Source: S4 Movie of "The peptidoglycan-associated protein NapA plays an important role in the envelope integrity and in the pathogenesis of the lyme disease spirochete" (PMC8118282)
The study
The authors examine NapA in the Lyme disease bacterium's cell envelope and test how human immune cells respond to peptidoglycan (PG, cell-wall material) from wild-type (5A11) and napA mutant (5A11/napA) bacteria, with or without protease treatment to remove attached protein.

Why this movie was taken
It is one of a set comparing PG samples in a microfluidic migration chip. Cells are human HL-60 cells differentiated to a neutrophil-like state (dHL-60), stained with Hoechst (blue, DNA), over a transmitted-light image. They are loaded in the central vertical chamber; ladder-shaped channels (10 µm wide and tall) lead to a reservoir on each side: media alone (left, "Media") and PG at 125 µg/mL (right, "5A11 + T"; T = trypsin-treated, though the methods say chymotrypsin was used). The caption says the PG is from 5A11/napA, but the label reads 5A11, so the strain is uncertain. Images every 2 min for 5 h at 37°C. The scale bar is unlabelled (500 µm in a similar figure).

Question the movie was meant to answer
Do the cells leave the central chamber, and if so, toward which side, how many and by what paths?

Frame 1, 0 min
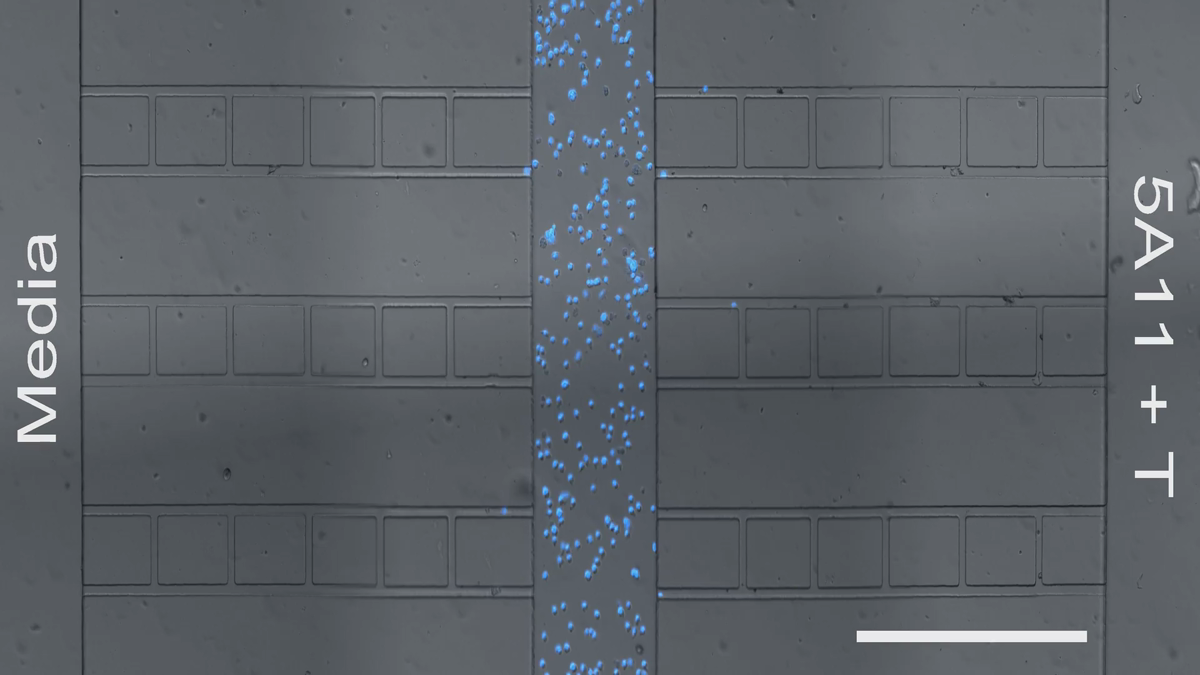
The dHL-60 cells stand in for human neutrophils, which crawl by pushing out an actin-rich front and contracting the rear with myosin. Neutrophils typically steer by comparing chemoattractant receptor signals across the cell body. Here the cells choose between two reservoirs, plain medium and *Borrelia* PG. Any gradient through the channels is unseen. The channels are about as wide as a cell, so leaving means entering a tight space, and each rung of the ladder offers a turn. Because protease should have stripped attached protein such as NapA from this PG, the test is whether the remaining wall material attracts cells, directly or through signals the cells release themselves. The uncertain strain label limits what can be said about NapA itself.

At this starting point the population is still in the central chamber. Hundreds of Hoechst-stained nuclei lie scattered across its width, singly or in small clumps, with no marked crowding toward either reservoir. A few granular bodies lack Hoechst signal and may be debris or poorly stained cells. About four cells already sit in or at the mouths of PG-side channels and two or three on the media side. Loading flow probably put some there, though early crawling is possible, so they are the baseline rather than evidence of attraction.

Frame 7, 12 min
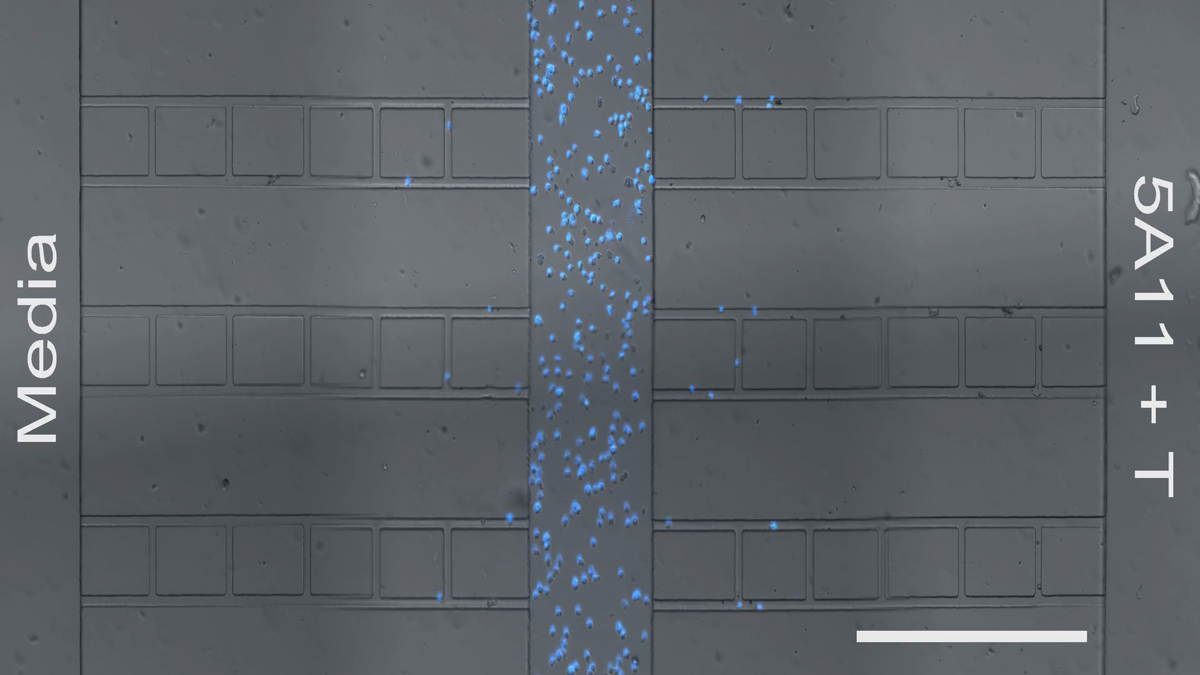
The dHL-60 cells are now actively leaving the central chamber on both sides. About a dozen occupy channels toward the PG, against seven or eight toward media. Several advance a little further in almost every frame, and opposite moves at the same time argue for crawling rather than bulk flow, so some of the starting channel cells were probably already migrating, not just carried in at loading.

The PG side leads in number, but the leading cells have penetrated about equally far on both sides. Exit toward plain medium suggests general motility, with tight walls keeping a cell polarized along its channel, plus at most a modest pull from PG. The fastest cells make about 20 µm/min if the bar is 500 µm. Taking the channels as 10 µm wide instead makes the bar nearer 250 µm and halves that speed; both values lie within the range reported for dHL-60 cells in microchannels (PMC7804120).

Paths are not all straight. On each side a cell crosses a rung to the other rail, and one PG-side cell shifts back and forth within its rung. Most of the population remains in the chamber.

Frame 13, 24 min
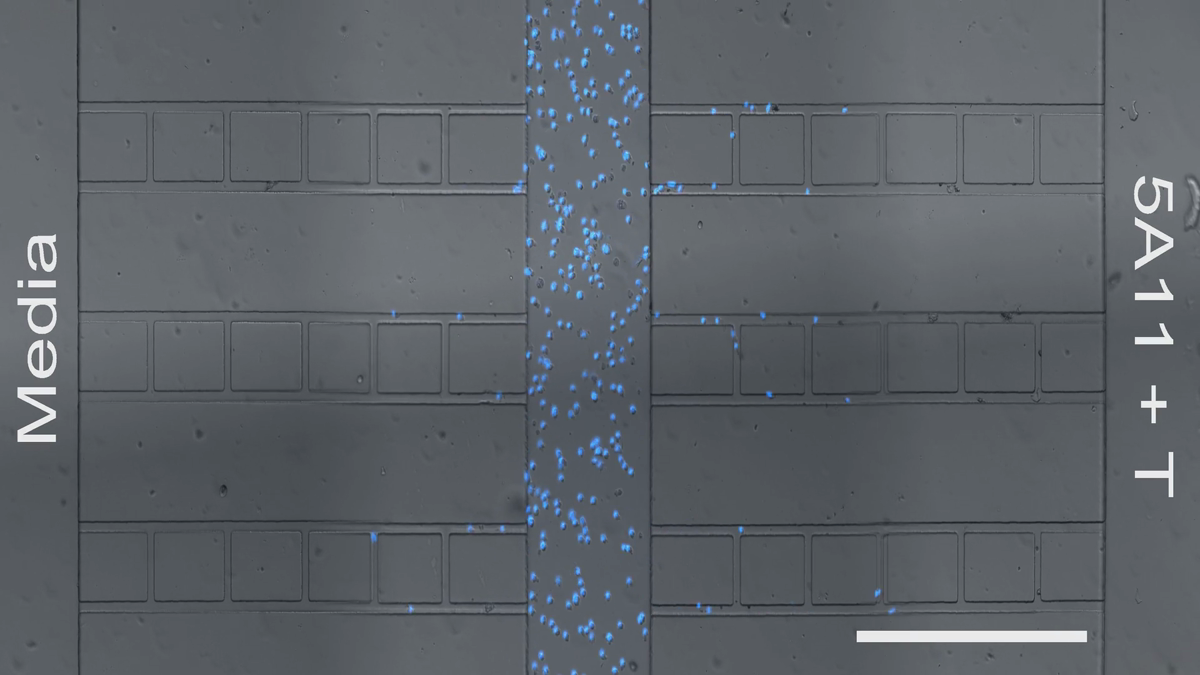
The dHL-60 population is now clearly biased toward the PG side: channel cells there have roughly doubled to about 25, while the media side has barely changed, at eight or nine. The leaders have separated too. The farthest PG-side cells are just over halfway to the reservoir, against about a third on the media side, so the earlier reading of at most a modest pull now looks too weak.

Media-side cells are not simply slower. Two in the upper ladder turned back and crawled to the chamber mouth, while others in the lower ladders kept moving outward. That mix argues against bulk flow across the whole chip, though flow within one ladder remains possible. Reversal fits cells sensing a gradient, but undirected wandering could also explain so few.

On the PG side, several cells crowd one channel mouth and others take rungs between rails. Early arrivals may be recruiting followers, perhaps through secreted LTB4 as in other neutrophil studies, but entry at a popular opening could look the same.

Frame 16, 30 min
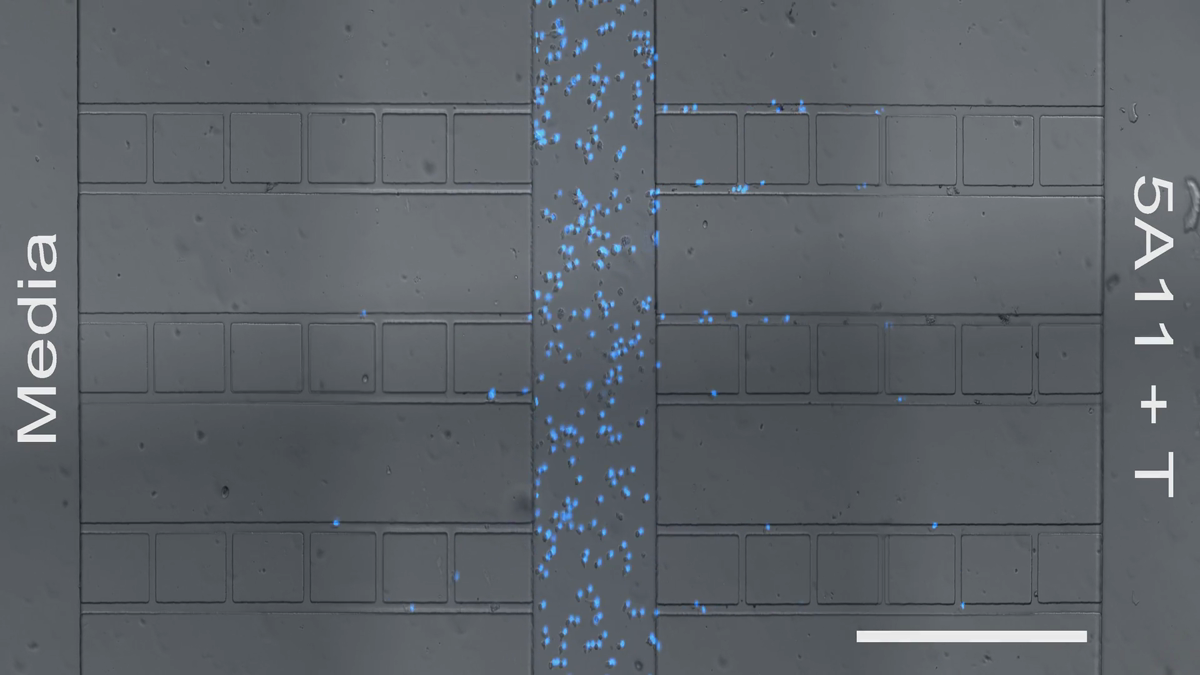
The bias toward PG now comes as much from cells returning on the media side as from new exits. The PG channels hold only slightly more dHL-60 cells, about 27, while the media side falls to six or seven. The two upper-ladder cells have re-entered the chamber, and a middle-ladder cell crawled back to its mouth, although two others still advanced.

The PG-side leader keeps a steady pace and is about two-thirds of the way across. Another cell crossed a rung to the opposite rail, then resumed toward PG, as expected if it reads a gradient at each junction, though persistent polarity may contribute. The cells crowding one mouth have moved inward as a loose train, compatible with relay signalling or simply shared timing.

Attraction is not uniform: one PG-side cell steadily backtracked while another advanced along the same rail. That argues against flow, which I had left possible within a single ladder, at least there.

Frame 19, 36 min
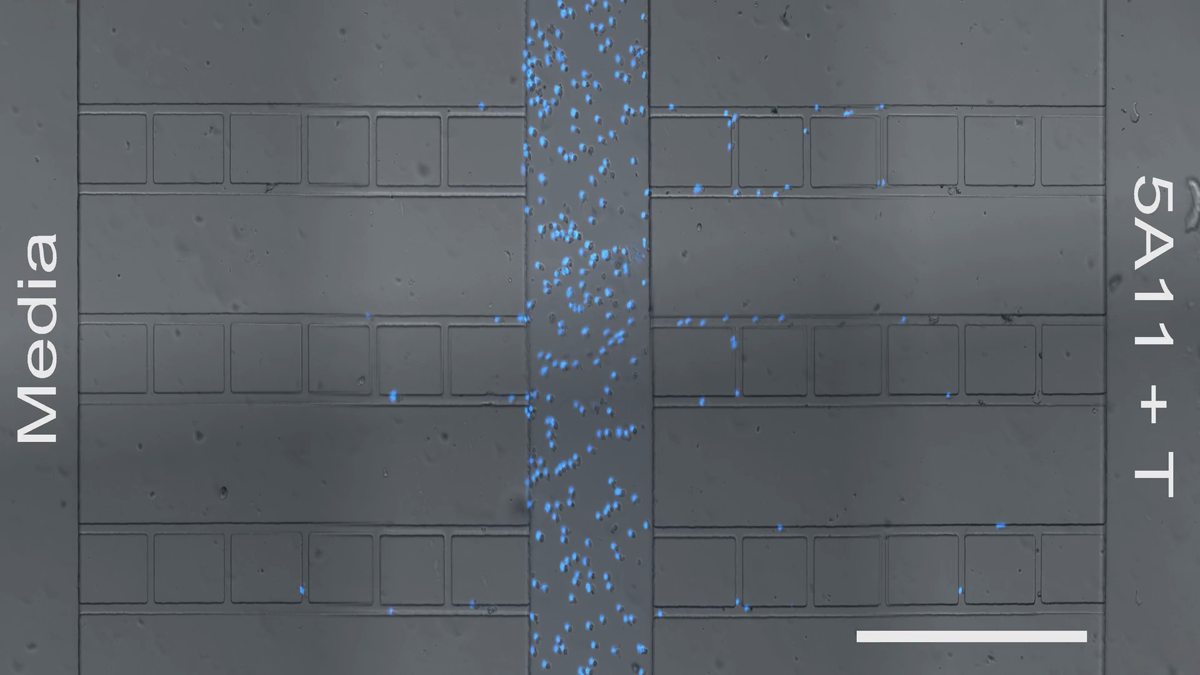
The dHL-60 cells are again entering both sides, so the media-side decline in my previous note was temporary rather than a trend. Media channels now hold about nine or ten cells, helped by new entries in the upper and middle ladders, against just over 30 toward PG. Cells beside the media-side wall probably sense little of any gradient and enter spontaneously.

Progress differs more than entry. On the media side, one middle-ladder cell crawls steadily outward, but three others stall or turn into a rung. The PG-side leader is about three-quarters of the way across, yet two cells met at a rung there, so I cannot tell whether it kept its rail or swapped. In the upper ladder, PG-side leaders gain little net distance, so attraction does not override pausing.

Newer PG-side arrivals are using the first rungs, climbing in one ladder and descending in another. Such sideways moves gain no ground toward PG, and may reflect local exploration or avoidance of crowded rails.

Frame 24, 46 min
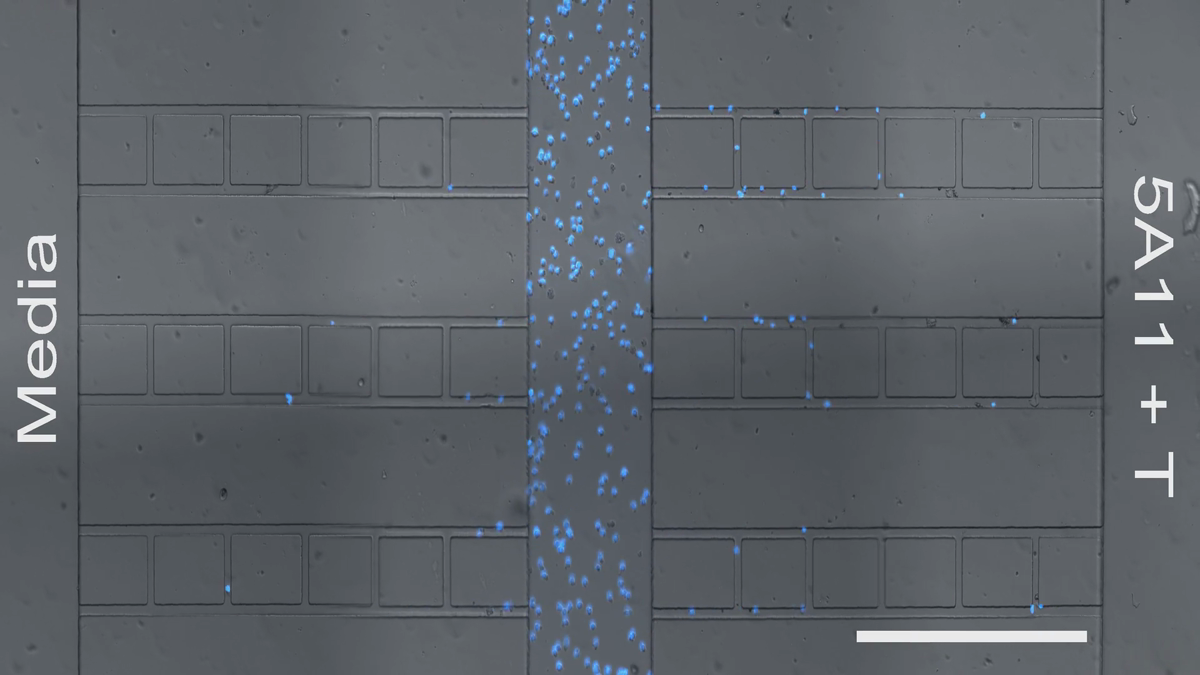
The dHL-60 leaders have nearly crossed to the PG reservoir, but none visibly enters it. The lower-ladder leader gets about nine-tenths of the way, then doubles back to the last rung and descends, meeting a second cell at its foot. A gradient that is shallow there, local cell signals or random turning could explain this reversal.

Other PG-side cells pause, then resume. One middle-ladder cell waits several minutes near a junction before advancing, and an upper-ladder cell breaks away to about three-quarters of the way, so that ladder's stall was temporary. Several cells gather in the middle ladder's second rung, compatible with relay signalling or shared routes.

About 35 cells now occupy PG channels and 11 media channels. I earlier made too much of progress: the media-side leader is two-thirds across, and a middle-ladder cell or pair keeps nearly the PG leaders' pace. PG therefore seems to bias entry and persistence more than speed, while another lower-ladder media cell backtracks almost to the chamber.

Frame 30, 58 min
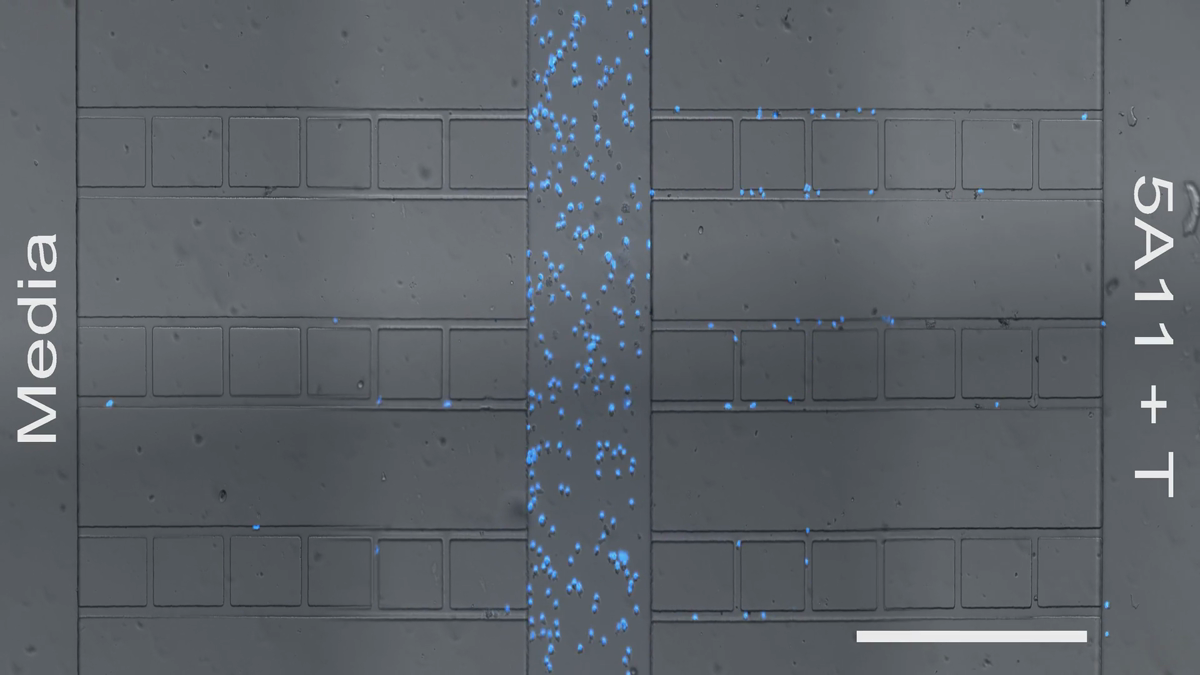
The first dHL-60 cells have now crossed to the PG reservoir. The two cells that met at the lower ladder's last rung resumed outward, so that reversal was only a detour. They emerged by about 52–54 min and now hug the reservoir wall by the exit, perhaps because a uniform PG bath gives little direction, or simply through wall contact. The middle-ladder leader is just reaching the reservoir and the upper-ladder leader nearly so, while another at about three-quarters has barely moved.

PG channels hold nearly 40 cells, with a loose train building in the upper ladder; media channels fall to about seven. The upper media ladder has emptied as its cell returned to the chamber, and the lower-ladder leader climbed a rung, then turned back.

Yet the middle media cell or pair crawls steadily to over nine-tenths across, about twice as fast as the advancing PG leaders. Confinement and intrinsic polarity can probably sustain long runs, supporting PG as a bias on entry and direction rather than speed.

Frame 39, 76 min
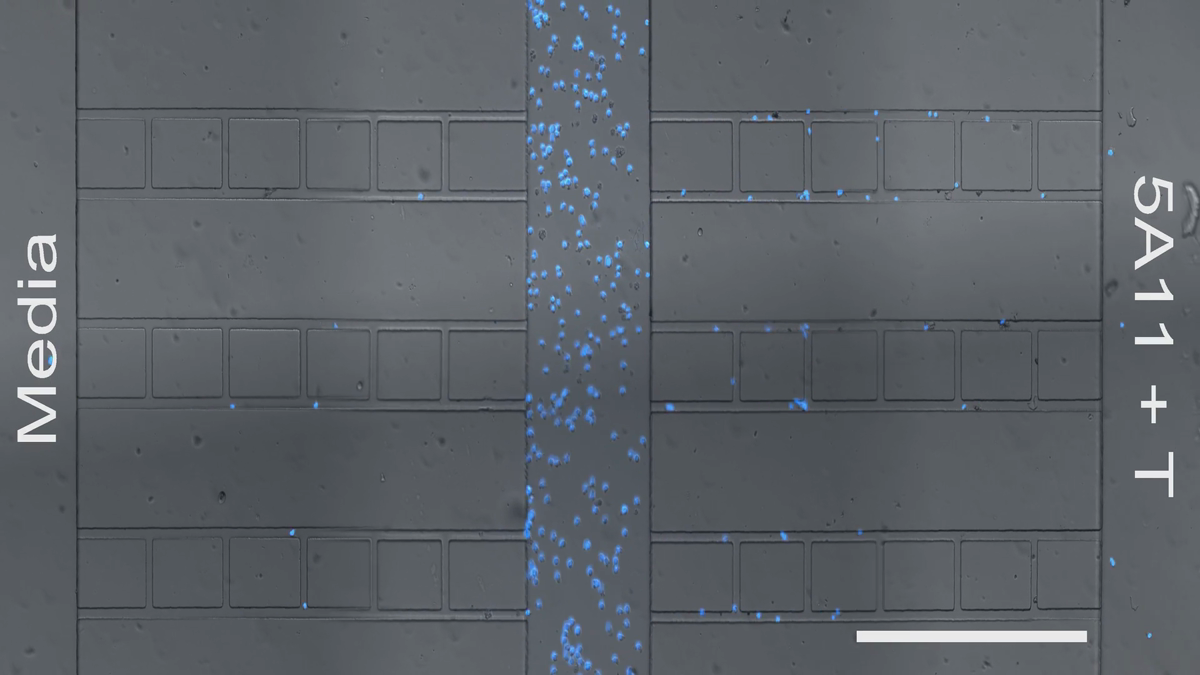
The dHL-60 population has now sent cells out of both sides, four into the PG reservoir and one into media, so exit alone does not require PG. The media-side runner emerged at about 62–64 min and kept crawling into open medium. Two more cells crawl steadily outward along its rail and another enters the upper ladder, showing how far persistent motility in confinement can carry cells.

PG still dominates entry, with nearly 40 cells in its channels against six. Many cells linger there. In the middle ladder, one cell descends the second rung to join others on the lower rail in a tight cluster at its foot, with a similar group in the upper ladder. Short-range attraction between cells, perhaps through LTB4, or simple crowding at a junction could hold them there.

The stalled upper-ladder cell has resumed, while a middle-ladder cell slips back. The two lower-ladder pioneers have left the reservoir wall, so the hugging I described was temporary.

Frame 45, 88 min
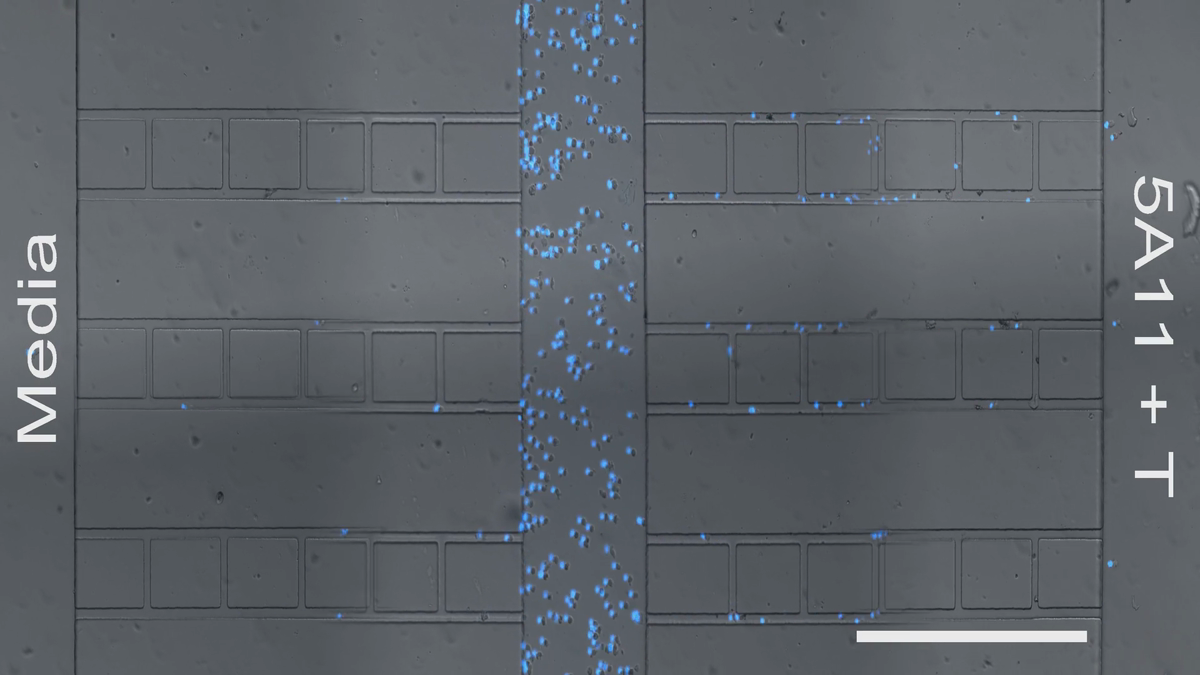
The dHL-60 cells are holding their course better toward PG than toward media. PG channels now contain roughly 45 cells against eight, and another upper-ladder cell reached the PG reservoir at about 82–84 min. On the media side, one of the two followers I called steady outward runners turned back and crawled to near the chamber, and the lower-ladder leader also retreated. Others still advance or enter, so persistence without attractant remains possible but unreliable.

The middle-ladder cluster on the PG side was temporary: a cell climbed the rung, the group re-formed, then cells spread outward along the lower rail. Stable adhesion or blockage therefore seems unlikely, whereas brief local attraction or shared timing still fits. The upper ladder now has a larger gathering around its third rung, farther out, as a relay signal such as LTB4 might produce.

Detours need not erase direction. One lower-ladder cell entered the second rung, returned to its rail, then resumed toward PG and joined a slower cell.

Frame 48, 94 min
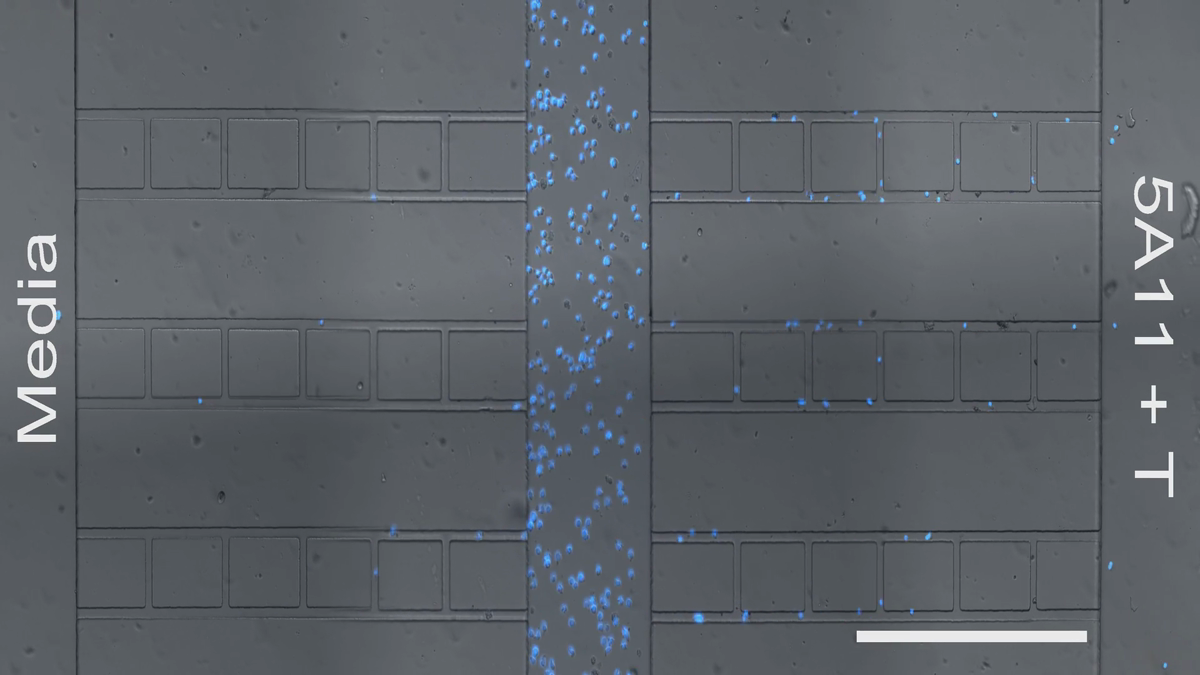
The dHL-60 cells on the media side are now giving up their outward runs almost together. Five channel cells retreat, including the last steady outward runner; one crawls back to the chamber mouth, and another backs up and then climbs a rung. The others there have stalled or reached the mouth. This strengthens directional bias over spontaneous persistence: cells may be sensing PG, or signals such as LTB4 from the crowded chamber and beyond. Flow toward PG could mimic this, but on one middle PG-side rail one cell slips back while another advances almost to the reservoir, arguing against flow there.

PG channels still hold about 45 cells, and new ones enter the lower ladder, but I see no clear new exit. The upper-ladder gathering shifts down the third rung to its foot, then begins to spread along the lower rail, as the middle-ladder group did. Brief recruitment or shared routing therefore fits better than a lasting swarm.

